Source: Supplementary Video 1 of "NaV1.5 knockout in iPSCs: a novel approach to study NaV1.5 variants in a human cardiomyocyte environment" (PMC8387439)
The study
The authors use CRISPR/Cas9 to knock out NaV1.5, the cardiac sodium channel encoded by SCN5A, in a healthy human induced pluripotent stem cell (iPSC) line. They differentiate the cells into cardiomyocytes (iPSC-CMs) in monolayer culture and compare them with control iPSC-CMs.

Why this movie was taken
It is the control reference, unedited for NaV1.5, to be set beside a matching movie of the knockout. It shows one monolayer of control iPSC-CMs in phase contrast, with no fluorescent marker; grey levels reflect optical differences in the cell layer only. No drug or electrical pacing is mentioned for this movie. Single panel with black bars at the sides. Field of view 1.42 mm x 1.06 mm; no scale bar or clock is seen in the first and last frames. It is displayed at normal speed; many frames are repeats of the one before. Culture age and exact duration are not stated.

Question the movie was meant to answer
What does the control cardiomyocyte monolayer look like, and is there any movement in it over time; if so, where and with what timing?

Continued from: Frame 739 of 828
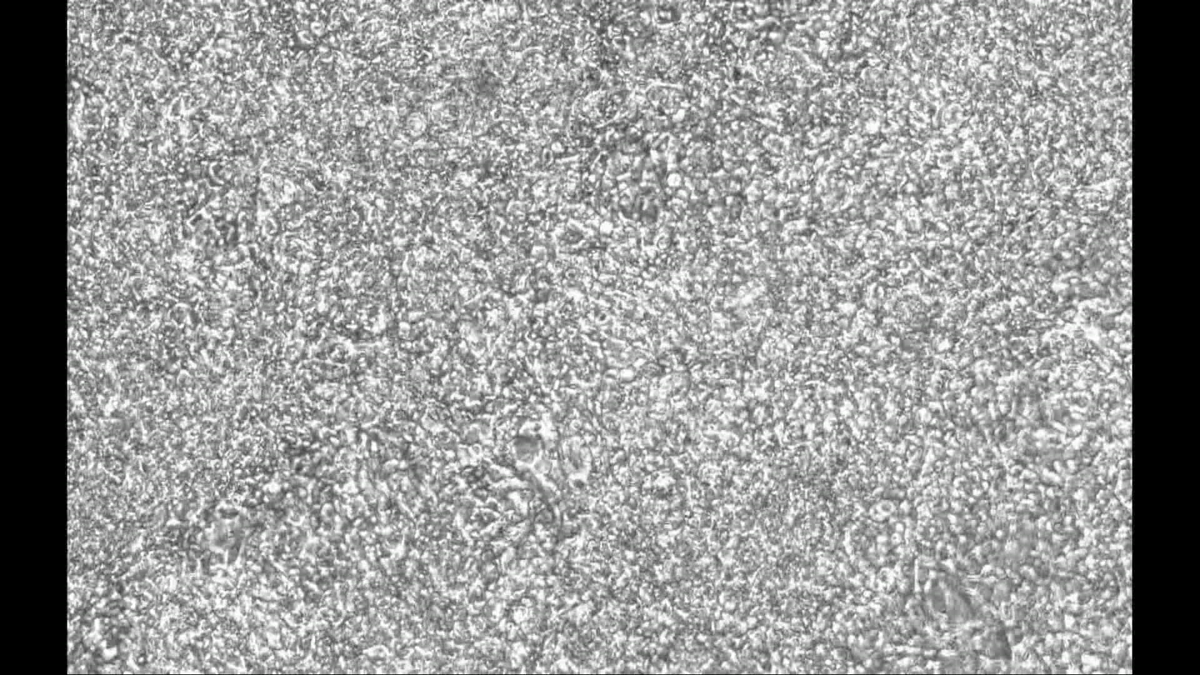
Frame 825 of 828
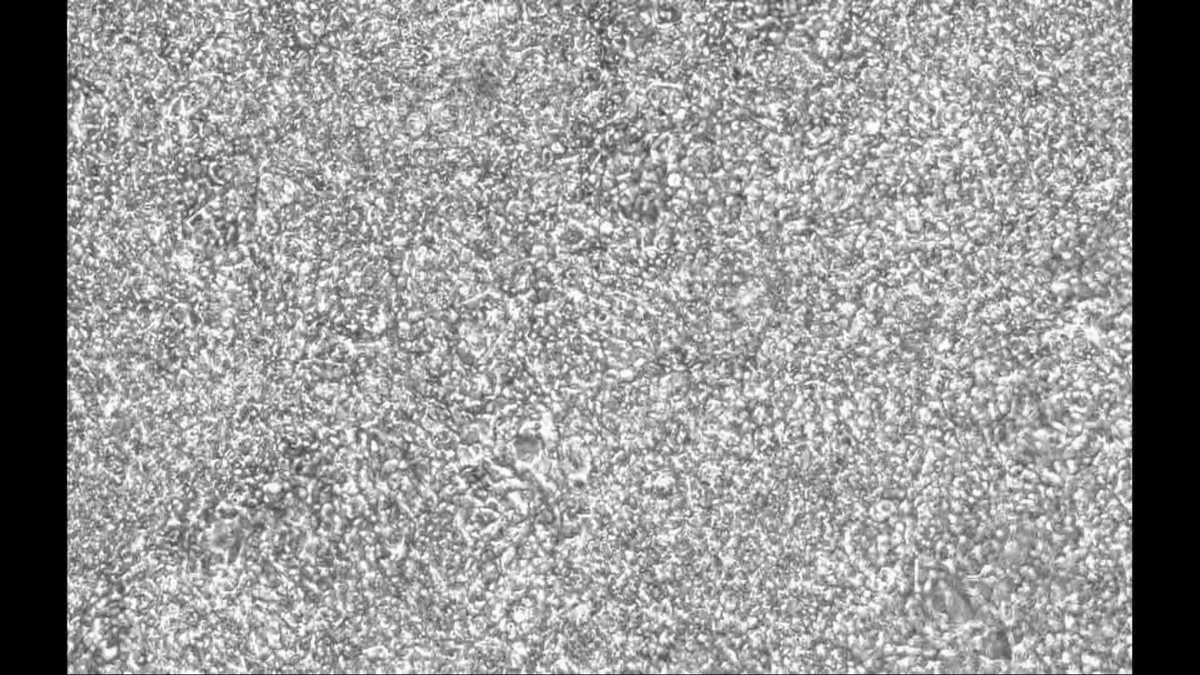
The control sheet makes one more contraction, peaking near frame 803, and by frame 825 it is about nine-tenths relaxed. The strip and dark granular cells beside the smooth patch have returned close to their resting appearance, as they do late in each relaxation.

Across the movie the sheet has beaten twelve times, at intervals averaging about 72 frames and ranging from 67 to 76. Typical displacement stays at about 0.8 µm throughout, with no sign of fatigue, contracture or detachment. Excitation, calcium handling and elastic recoil must therefore recover fully in each cycle. At 25 to 30 frames per second this is 21 to 25 beats per minute. The cells contract together, nearly isometrically, and the local pulls point in many directions. The movie establishes spontaneous, rhythmic, field-wide contraction in the control, but not its pacemaker site, conduction speed or dependence on NaV1.5.

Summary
Control iPSC-CMs form a confluent sheet that beats twelve times, with contractions peaking near frames 17, 89, 161, 233, 303, 375, 446, 513, 579, 655, 731 and 803. The first is already under way when the movie opens. Intervals average 72 frames, which is 2.4 to 2.9 seconds, or 21 to 25 beats per minute, if playback is 25 to 30 frames per second. A spontaneous pacemaker probably starts each beat; calcium and cross-bridges then shorten the cells, and calcium removal with elastic recoil resets them. Only the motion is seen.

The beat is hard to see because it is nearly isometric. Cells typically move 0.8 µm and at most about 2.6 µm, and the sheet has no net displacement. Every beat repeats nearly the same local pattern of pulls, which compression flicker would not do. Movement rises over about 10 frames, stays near its peak for about 8, falls quickly, then creeps back. The size of the beat does not change, and the sheet stays confluent and anchored.

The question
Largely answered. The control monolayer is confluent, dense and granular, with a few smoother patches, and it beats rhythmically across the whole field about every 72 frames. Each contraction lasts about 19 frames at half height, roughly 0.6 to 0.8 seconds. The largest movement is in granular cells below the round refractile cell above the centre; the smooth patch below the centre and the patch near the lower corner move least. Frames 1 and 643 fall on rising phases, 19 near a peak, 73 at an onset, 239, 381, 519 and 739 during relaxation, 825 late in relaxation, and 37 and 51 at rest.

No delay between regions is resolved. At the 9 to 11 cm/s measured in paced control sheets elsewhere (PMC7844414), a wave would cross the field in half a frame or less, so origin and direction of spread remain unknown. Rates in real time depend on the assumed frame rate. The matching knockout movie also beats, about every 80 frames, so spontaneous beating alone does not show that NaV1.5 is working, and one field of each cannot establish a difference in rate.

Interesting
First, the rhythm varies. Intervals are 69 to 74 frames early, shorten to about 67 near frames 500 to 567, then lengthen to 73 to 76. Timing the rise or the fall of each beat gives the same intervals to within about a frame, and the knockout movie stays near 80 throughout, so the variation is probably real. Variation in pacemaker current or calcium cycling could cause it. Longer recordings from many sheets, with calcium imaging, would test this.

Second, motion is uneven although timing is shared. Groups of cells move together over less than about 100 µm, and regions 200 µm apart pull in unrelated directions. On rigid substrates, differences in adhesion and contractile strength can produce this even when action potentials are uniform (PMC9299844). That is the likeliest reading here, but the substrate is not stated. Repeating the measurement on a soft gel, followed by troponin and vimentin staining, would help.

Third, movement stays near its peak before a fast release. A long action potential plateau or slow calcium removal could sustain shortening, or neighbours could hold each other stretched. Imaging contraction together with voltage and calcium would distinguish these.

